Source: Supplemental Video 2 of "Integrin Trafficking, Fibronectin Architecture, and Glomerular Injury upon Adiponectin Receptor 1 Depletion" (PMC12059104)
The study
The authors study AdipoR1 in human kidney tissue, knockout mice and cultured human podocytes, and test what losing the receptor does to podocytes, including under mechanical stress.

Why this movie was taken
It belongs to a pair comparing control and AdipoR1-knockdown podocytes under flow. Immortalized human podocytes (AB8/13), stably expressing AdipoR1 shRNA or scramble shRNA, were differentiated for 10–14 days on glass, placed in a flow chamber at 37°C and exposed to fluid flow shear stress of 2 dyne/cm2. Single panel, transmitted light, 20× objective, no fluorescent marker. The video shows extracted frames from a one-hour recording; images used for analysis were 120 s apart, which fits the roughly 31 distinct frames here. No clock or scale bar is visible, and the flow direction is not given.

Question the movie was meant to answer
How do these podocytes behave under fluid flow over one hour, and how far, if at all, do individual cells move?

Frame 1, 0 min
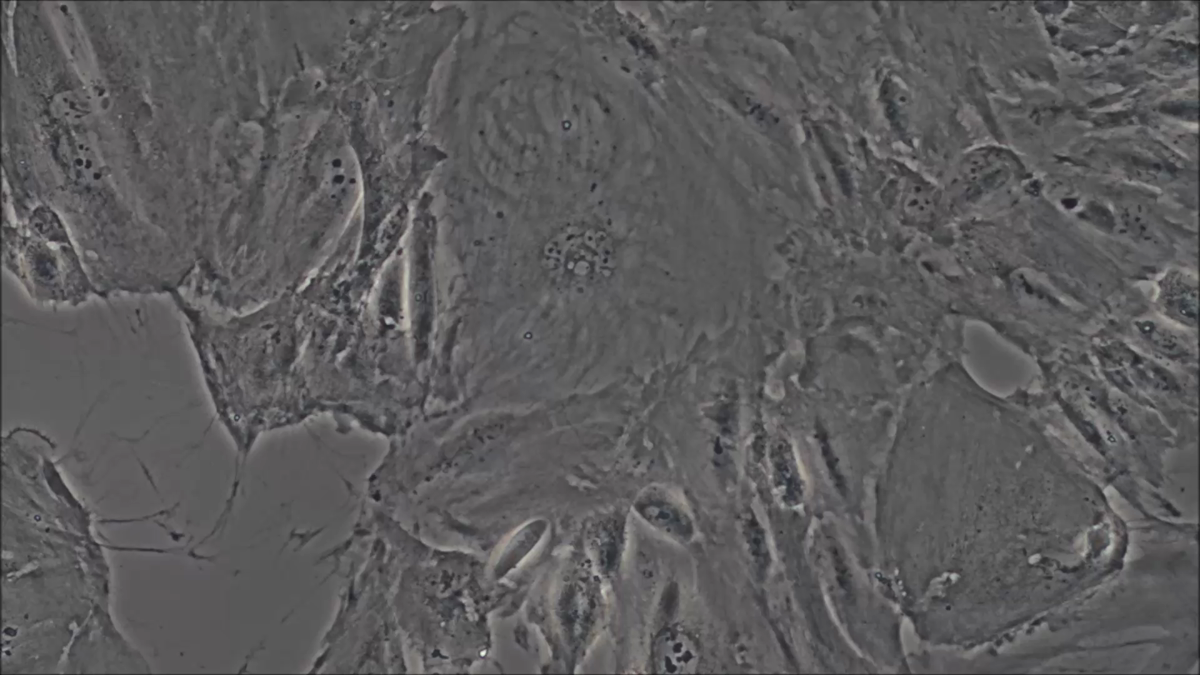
These are human podocytes, the cells that wrap glomerular capillaries and hold on to the basement membrane while filtrate flows past them. In the kidney, integrin adhesions coupled to contractile actin resist that drag, and podocytes that lose their grip are shed into the urine and poorly replaced (PMC7408282). AdipoR1 is an adiponectin receptor, linked in other cells to AMPK (PMC6558395) and to ceramide breakdown (PMC8876453). The experiment asks whether podocytes in which it is probably knocked down still hold their shape and position under 2 dyne/cm2 of shear; in culture they have neither foot processes nor a true slit diaphragm.

At the start the cells are attached and form a nearly continuous but uneven layer. Very large, thin cells, as expected after differentiation, lie among narrow, thicker ones whose bright phase halos suggest they are less spread. The big central cell gathers dark granules and clear vacuoles, probably around its nucleus, and its faint streaks and arcs may be actin bundles. Bare glass remains in one large gap, in a smaller hole and in narrower openings between the granular cells and at the far margin of the layer. Concave cell borders along the large gap suggest edges under tension between anchor points, and thin branched strands on the glass could be processes or retraction fibres. One frame cannot show movement, but these free edges offer good places to detect it.

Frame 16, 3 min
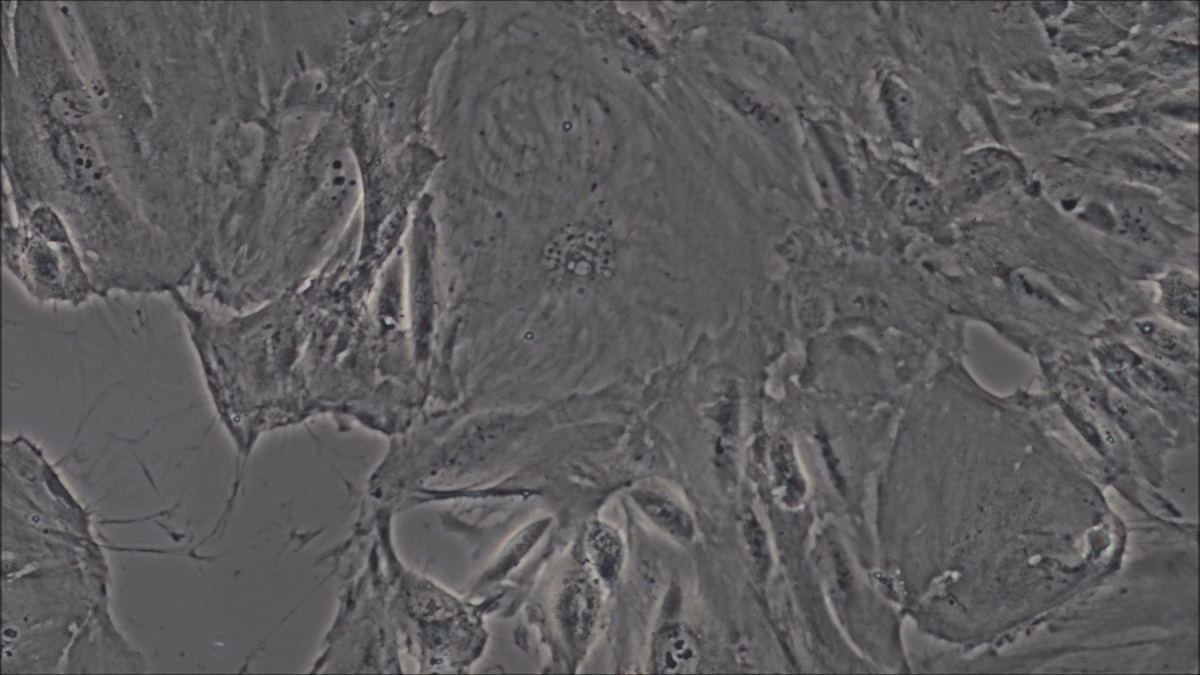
Part of the podocyte layer has lost its hold. Below the big central cell, a broad thin cell and its neighbours have pulled apart, exposing what looks like bare glass where there was a continuous border. The upper cell's margin has drawn back and now carries a straight, dark strand, probably folded membrane and bundled actin under tension. Faint film below it may be lamella or remnants still attached. The slender cell beside the opening is now about a third longer, because its lower end reaches down to the torn corner, and the granular cells next to it stand out more clearly. These cells were probably coupled to the torn border, so the recoil of their neighbours stretched the slender one.

The opening appears within one sampling step, too abruptly for crawling alone to be likely. Adhesions or junctions probably gave way and actomyosin prestress made the edges recoil. Flow may have triggered this, but spontaneous contraction is also possible. The central cell and most others hold position, so failure is local.

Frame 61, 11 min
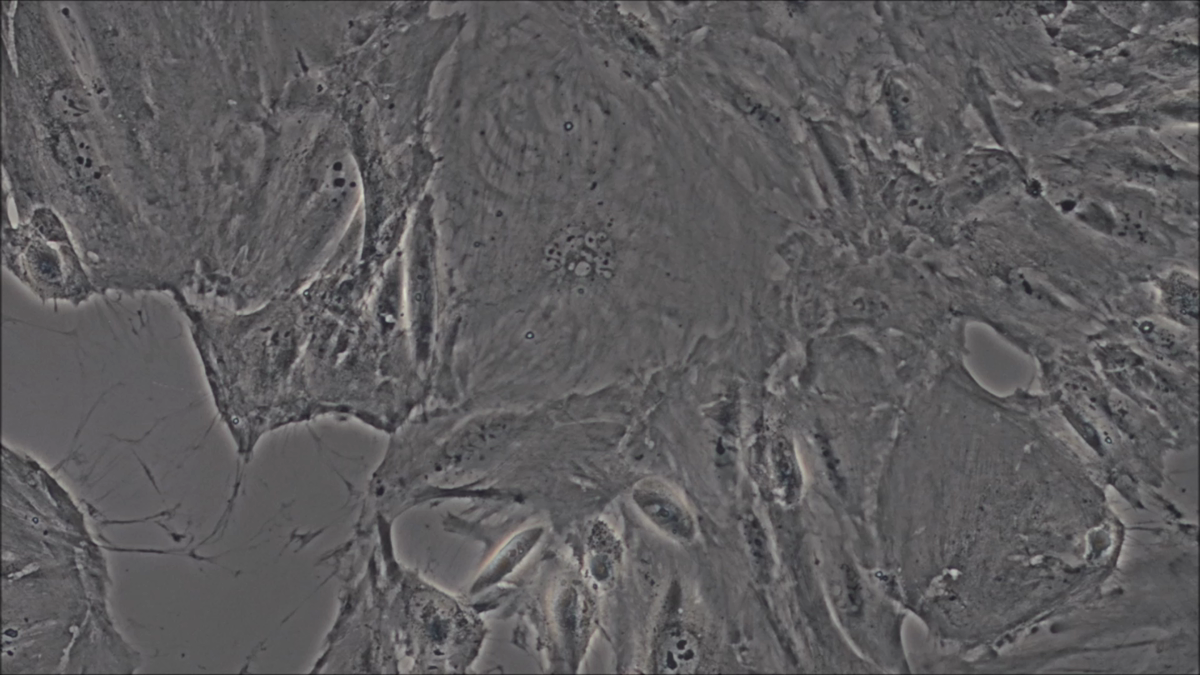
The tear has largely stabilised: after the abrupt failure, the cells around it make slow, small adjustments, and the opening neither spreads through the layer nor closes. The dark strand on the upper cell's margin gradually shortens, thickens and loses its straightness, with a knob forming at its inner end. This fits a released actin-rich fold contracting and relaxing, though retraction of loose membrane would look similar. Film still spans part of the opening, so some lamella or residue probably remains attached.

The slender cell beside the tear stays stretched, about a third longer than at the start, while its halo becomes brighter than before the tear. It is probably thickening along its body while both ends remain anchored; part of the brightening could be focus.

Free edges elsewhere are not idle. Across the large gap, the lower-left cell withdraws a thin, rounded lamella by about 5 min and its margin goes on retracting, and the small hole begins to shrink. The central cell's granule cluster barely moves. Most adhesions are therefore holding against the flow, with no consistent drift of cells in one direction.

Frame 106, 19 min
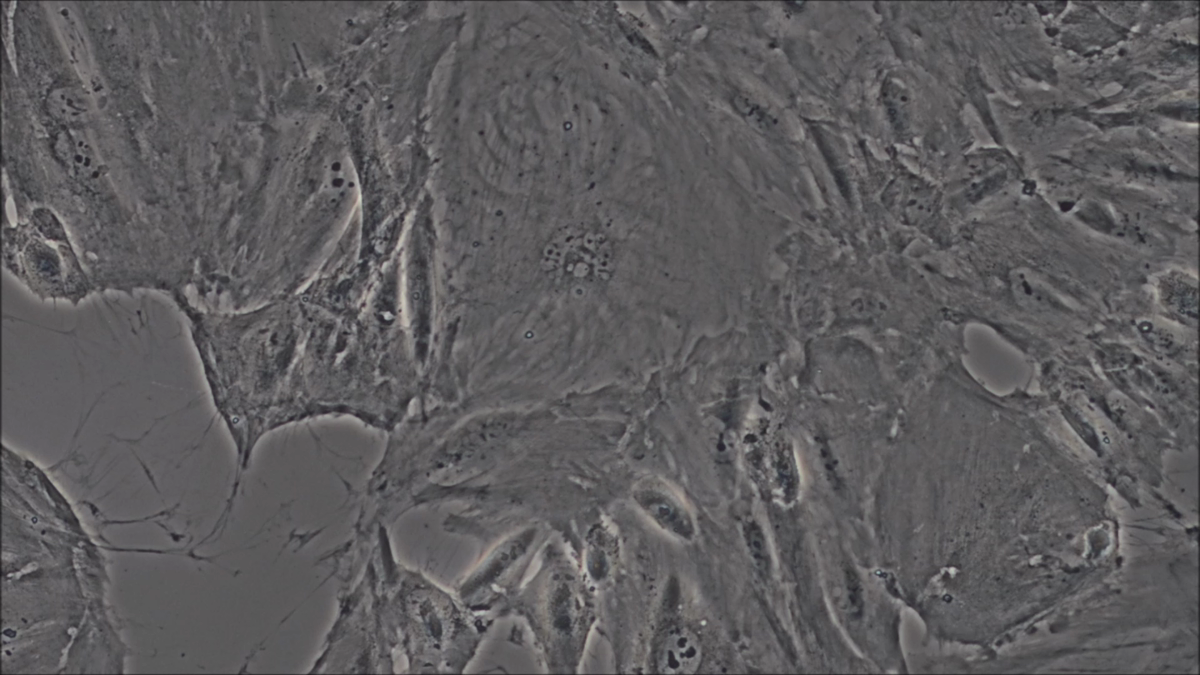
The layer yields again in a short step after several quiet minutes. Until about 16 min the torn region only relaxes, as the upper cell's dark strand pales and blends into the margin, probably as its folded membrane and actin loosen and respread. Between 16 and 19 min, the border between the slender cell and its granular neighbours shifts, leaving a bright cleft. The slender cell's halo drops, while the oval cell nearby keeps its own, so focus alone is an unlikely cause. Local adhesions or junctions probably slipped and redistributed tension.

A second site changes separately: to the right of the tear, a narrow cell's dark granules become conspicuous from 16 min and more so by 19. It may be contracting and thickening, or a thin overlying neighbour may have withdrawn.

Slower edge movements continue in the background. The small hole is now about an eighth smaller than at the start, the lower-left cell keeps drawing back from the large gap, and beside the big striated cell near the layer's far margin a neighbour's thin border withdraws, leaving dark strands on bare glass. The central cell's granule cluster stays put, which fits local yielding and edge retraction rather than layer-wide drift with flow.

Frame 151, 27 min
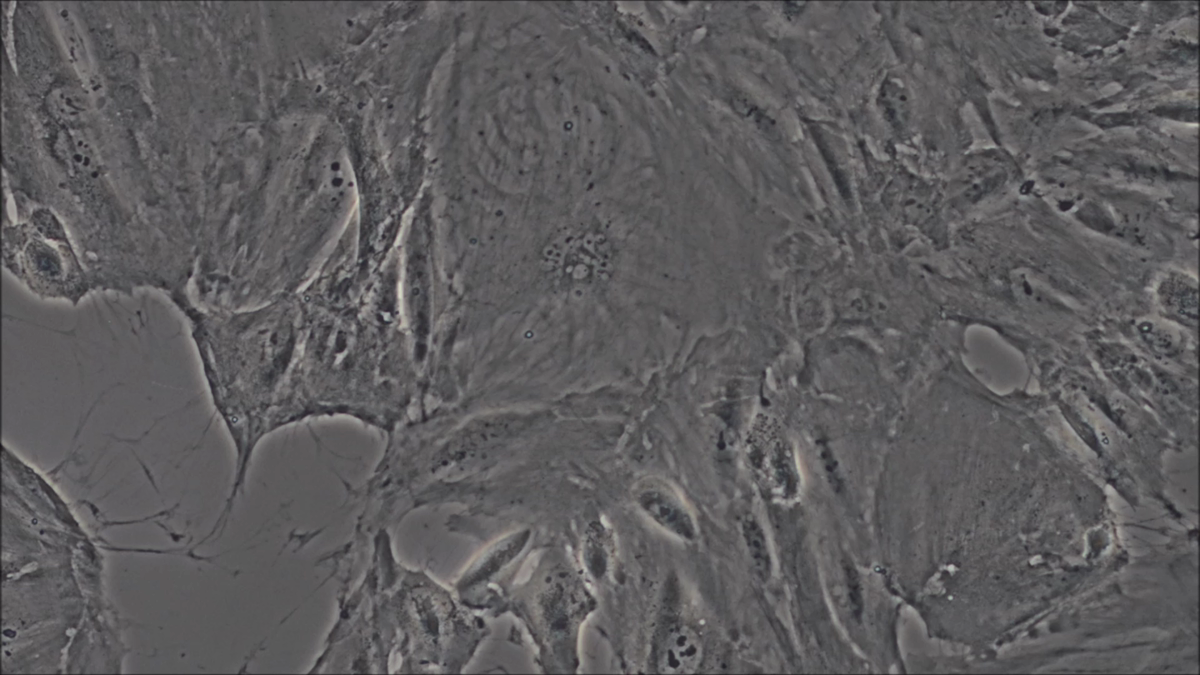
The layer goes back to slow local adjustment after the second slip. The cleft between the slender cell and its granular neighbour widens mainly by 22 min into a small pale triangle, then largely holds, probably because the freed borders have released tension and remaining adhesions carry the load. The slender cell's upper tip draws back slightly while its lower end stays anchored, consistent with mild shortening after losing a lateral attachment. The first tear neither closes nor spreads.

By 27 min the granular neighbour loses hold on its other side as well: the narrow patch of bare glass beside it extends upward along its flank as a bright cleft, so this cell is now partly freed from two borders. The narrow cell right of the tear has slightly paler granules, which weakens my idea that an overlying neighbour had permanently withdrawn; contraction and relaxation fits better, though a small focus shift in this frame may contribute.

The central cell's granules and the small hole change little here, while the lower-left cell continues to retract from the large gap. No collective drift is evident.

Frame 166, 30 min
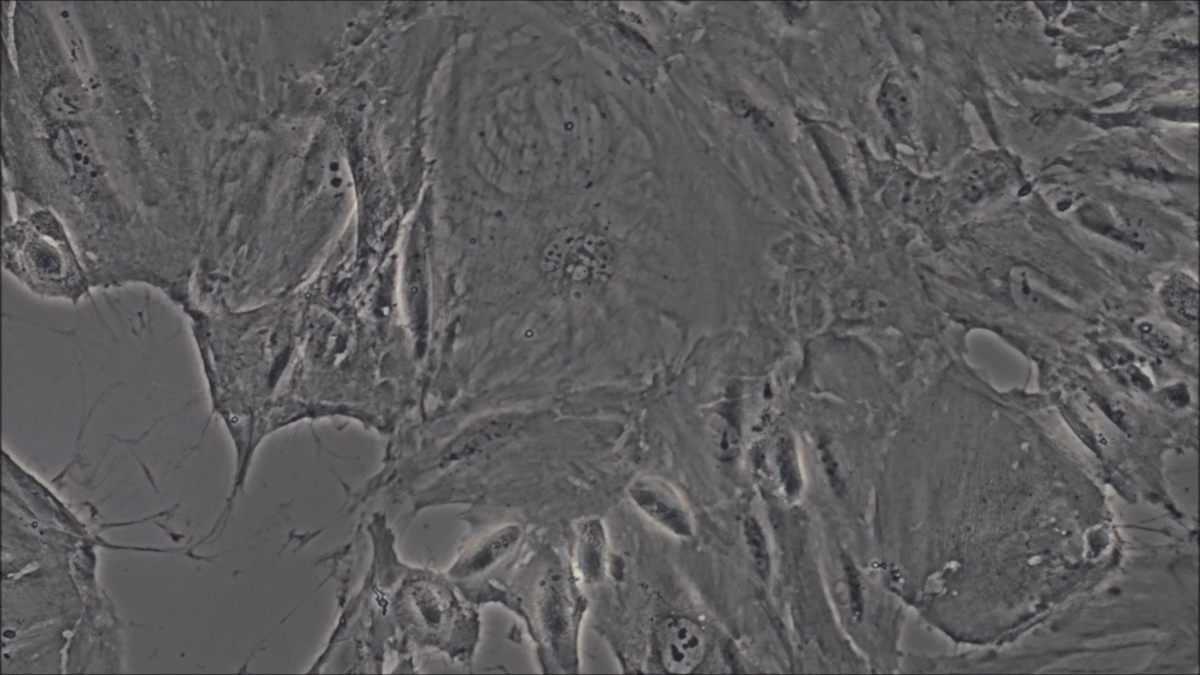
The cells around the first tear have rearranged, and several are now more compact together. The slender cell shifts sideways into the tear, its tapered ends become blunt and it broadens into a lens shape with only modest shortening, so the lower end that had stayed anchored has now slipped too. The likely cause is actomyosin contraction against weakening end adhesions, with flow as a possible but unproven trigger. The pale triangle beside this cell largely disappears, so that cleft was not a lasting gap.

The granular cell beneath the tear takes on a rounder outline with a clearer centre, the tear's lower corner draws in, and the neighbouring gap extends upward. Tension has therefore probably been redistributed across the shared borders. The small hole is about a quarter smaller than at 27 min and more evenly oval, as its surrounding cells advance or draw together.

This need not have been abrupt. Even the quiet parts of the layer, including the central granules, differ from the previous frame by about as much as they usually change over five sampling steps, so images were probably left out here and several minutes of gradual change may be compressed into one step. The central cell's granule cluster keeps its place, with no sign of layer-wide drift.

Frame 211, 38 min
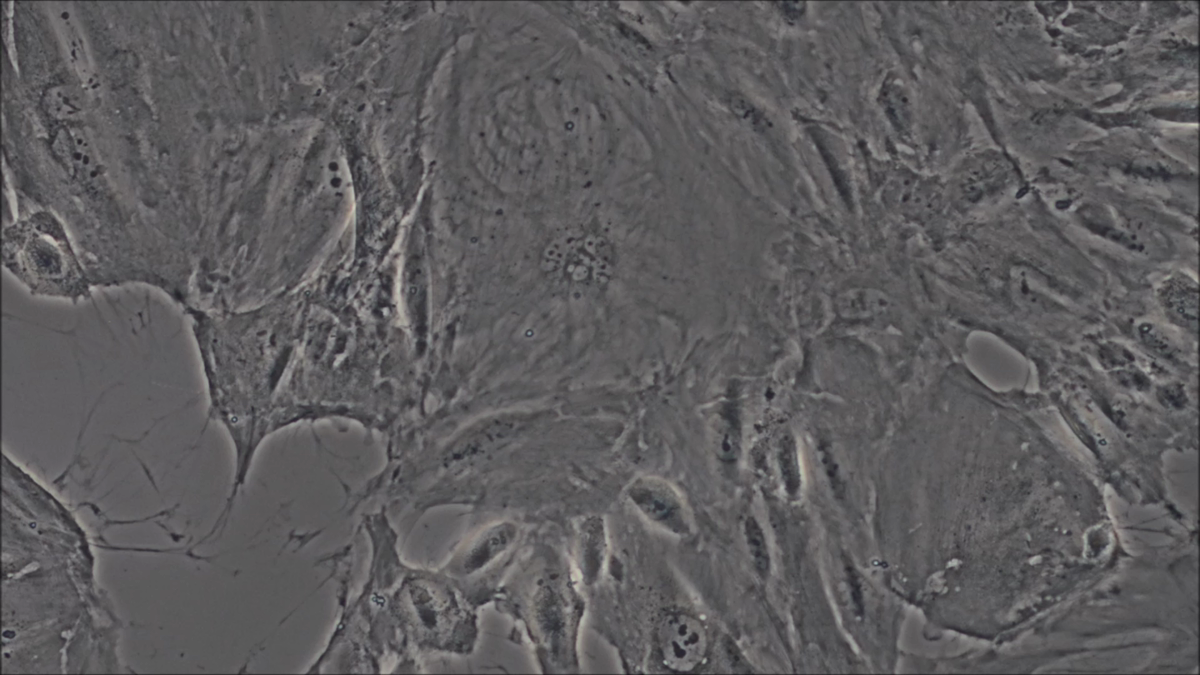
The compact cells around the first tear mostly hold their new shape, so the contraction seen at 30 min did not lead to rounding up and release into the flow. By 38 min the oval cell loses part of its halo and the slender cell a little of its own, paler skirts surround their dark bodies, and the granular cell below becomes less rounded. They may be relaxing and respreading thin lamellae as tension falls. Focus is an unlikely explanation, because image sharpness is steady over these minutes and a thick cell farther right keeps its bright flank. A bright refractile body lodged among the far right cells at 30 min is gone by 38 min; it was probably debris carried off by the flow, since the cells around it remain.

The tear persists, with film still spanning part of it. The small hole changes little after its earlier shrinkage, and the lower-left cell's retreat from the large gap slows. The central cell's granule cluster keeps its position, so substrate attachment remains stable across most of the layer.

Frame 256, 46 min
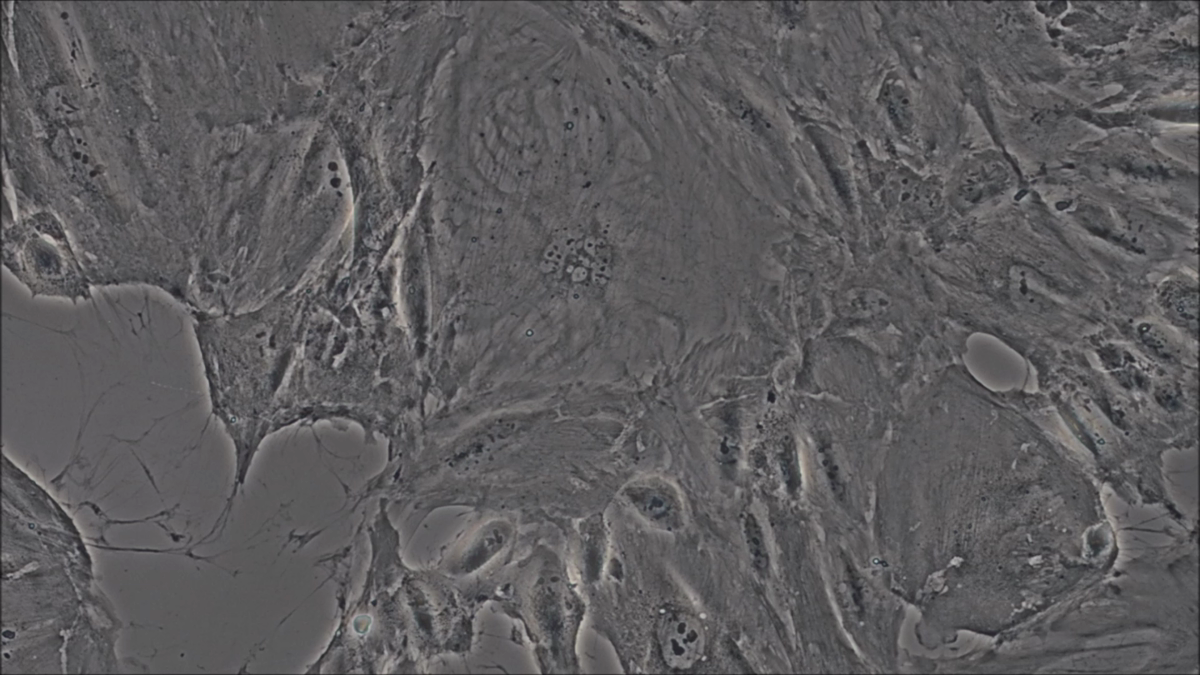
The podocyte layer is mostly holding steady under flow, with only modest shape adjustment around the first tear. The slender cell stays compact at the tear's edge, and the neighbouring oval cell gains a broader, rounder outline by 46 min. The granular cell below loses more of its clear, rounded outline. These cells are probably settling into a new balance between contractility and adhesion, although a focus shift from 44 min limits how much their outlines can tell us. None is seen to round up and detach, and the tear neither heals nor spreads.

That shift also brings out fine parallel striations in the central cell, the arched cell above the tear and the large cell to the right, probably actin stress fibres near the glass. Their appearance together argues against sudden assembly. Such bundles would carry tension between adhesions, fitting the stable granule cluster and the nearly unchanged small hole, while the lower-left cell still creeps back slightly from the large gap. There is still no layer-wide drift.

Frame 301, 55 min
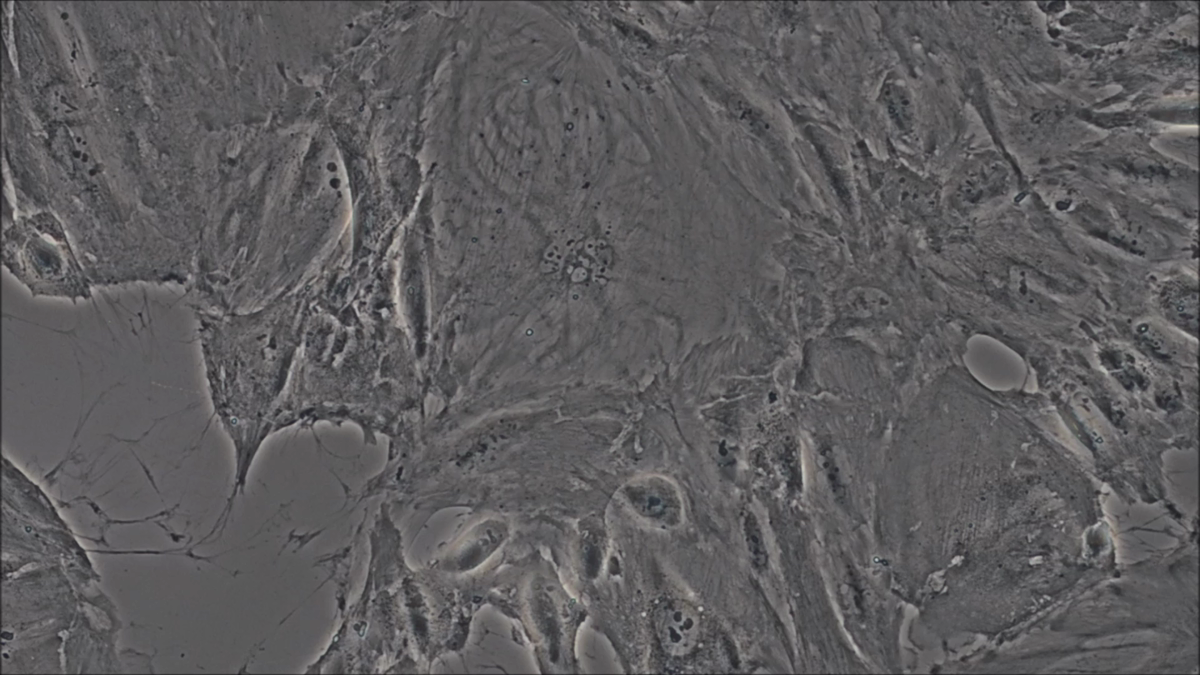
The podocyte layer spends this interval in slow local rearrangement, and its main change is another junctional opening among the cells that yielded earlier. Between the slender cell and the narrow, blunt cell beside it, a small pale cleft is visible at 49 min, brightens by 52 and extends downward by 55, while the blunt cell loses its bright flank. This gradual progression suggests a shared border being pulled apart step by step, probably as contractility outlasts a few remaining attachments. A thin, overlapping lamella withdrawing would look similar.

Two slower changes appear near the large gap. A small pale, striated patch brightens at the upper border of the broad cell above it, perhaps a thinning or parting overlap, and the gap's upper corner draws back, leaving strands on the glass, as the lower-left cell also continues to retreat.

The oval cell gains a more complete round rim but keeps its place, probably thickening while still adherent. The slender cell keeps its lens shape and the first tear neither spreads nor closes, so these contracted cells still have not detached. The central cell's granule cluster holds position. This persistence cannot be tied to AdipoR1 from one movie.

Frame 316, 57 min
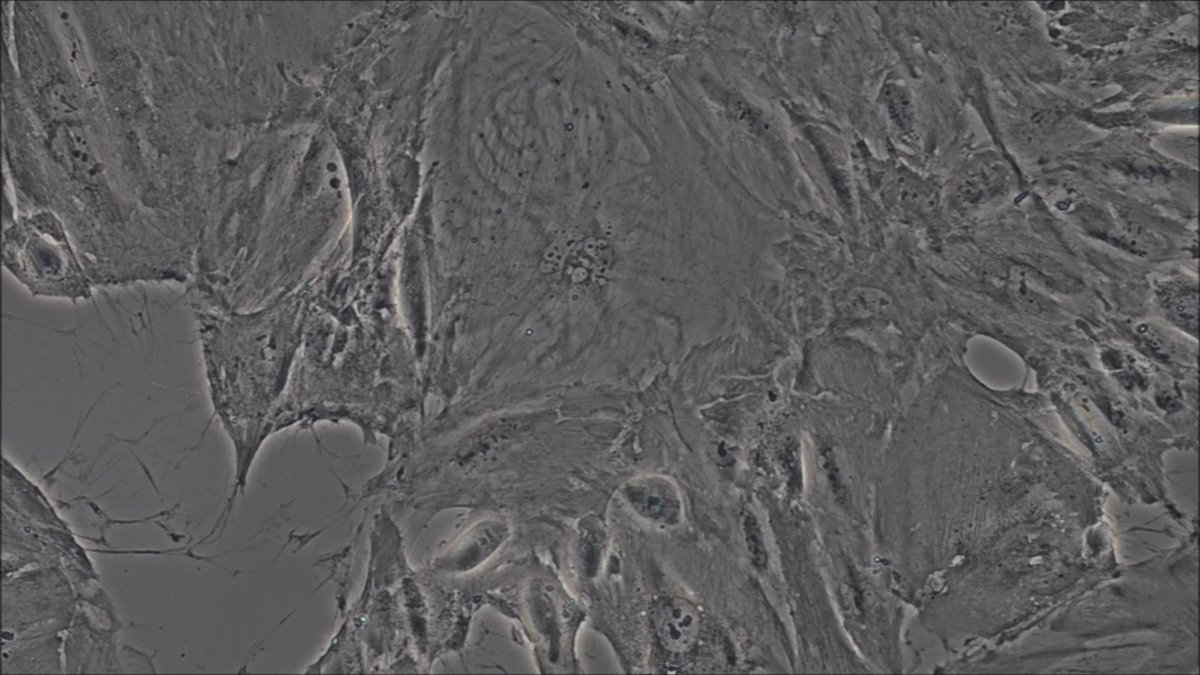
The podocyte layer is essentially steady over these two minutes: no cell visibly detaches, no new opening forms, and the differences in rims and texture are too small to separate from slight focus change. The pale cleft between the slender and blunt cells neither lengthens clearly nor closes, so the remaining attachments there are holding for now. The pale patch above the large gap also persists. The slender cell keeps its lens shape beside the persistent first tear, and the oval cell stays rounded but in place.

The central cell's granule cluster sits close to where it began, but free edges do not. The small hole has lost almost half its starting area, and the lower-left cell has drawn back steadily from the large gap. These podocytes have therefore responded by local, intermittent yielding at a few borders together with slow edge retraction and hole closure, with no shared drift in one direction. Contractile tension probably exceeded adhesion strength at those borders while most substrate adhesions carried the load. Whether flow caused those failures needs a static control, and whether AdipoR1 loss favoured them needs matched scramble recordings.

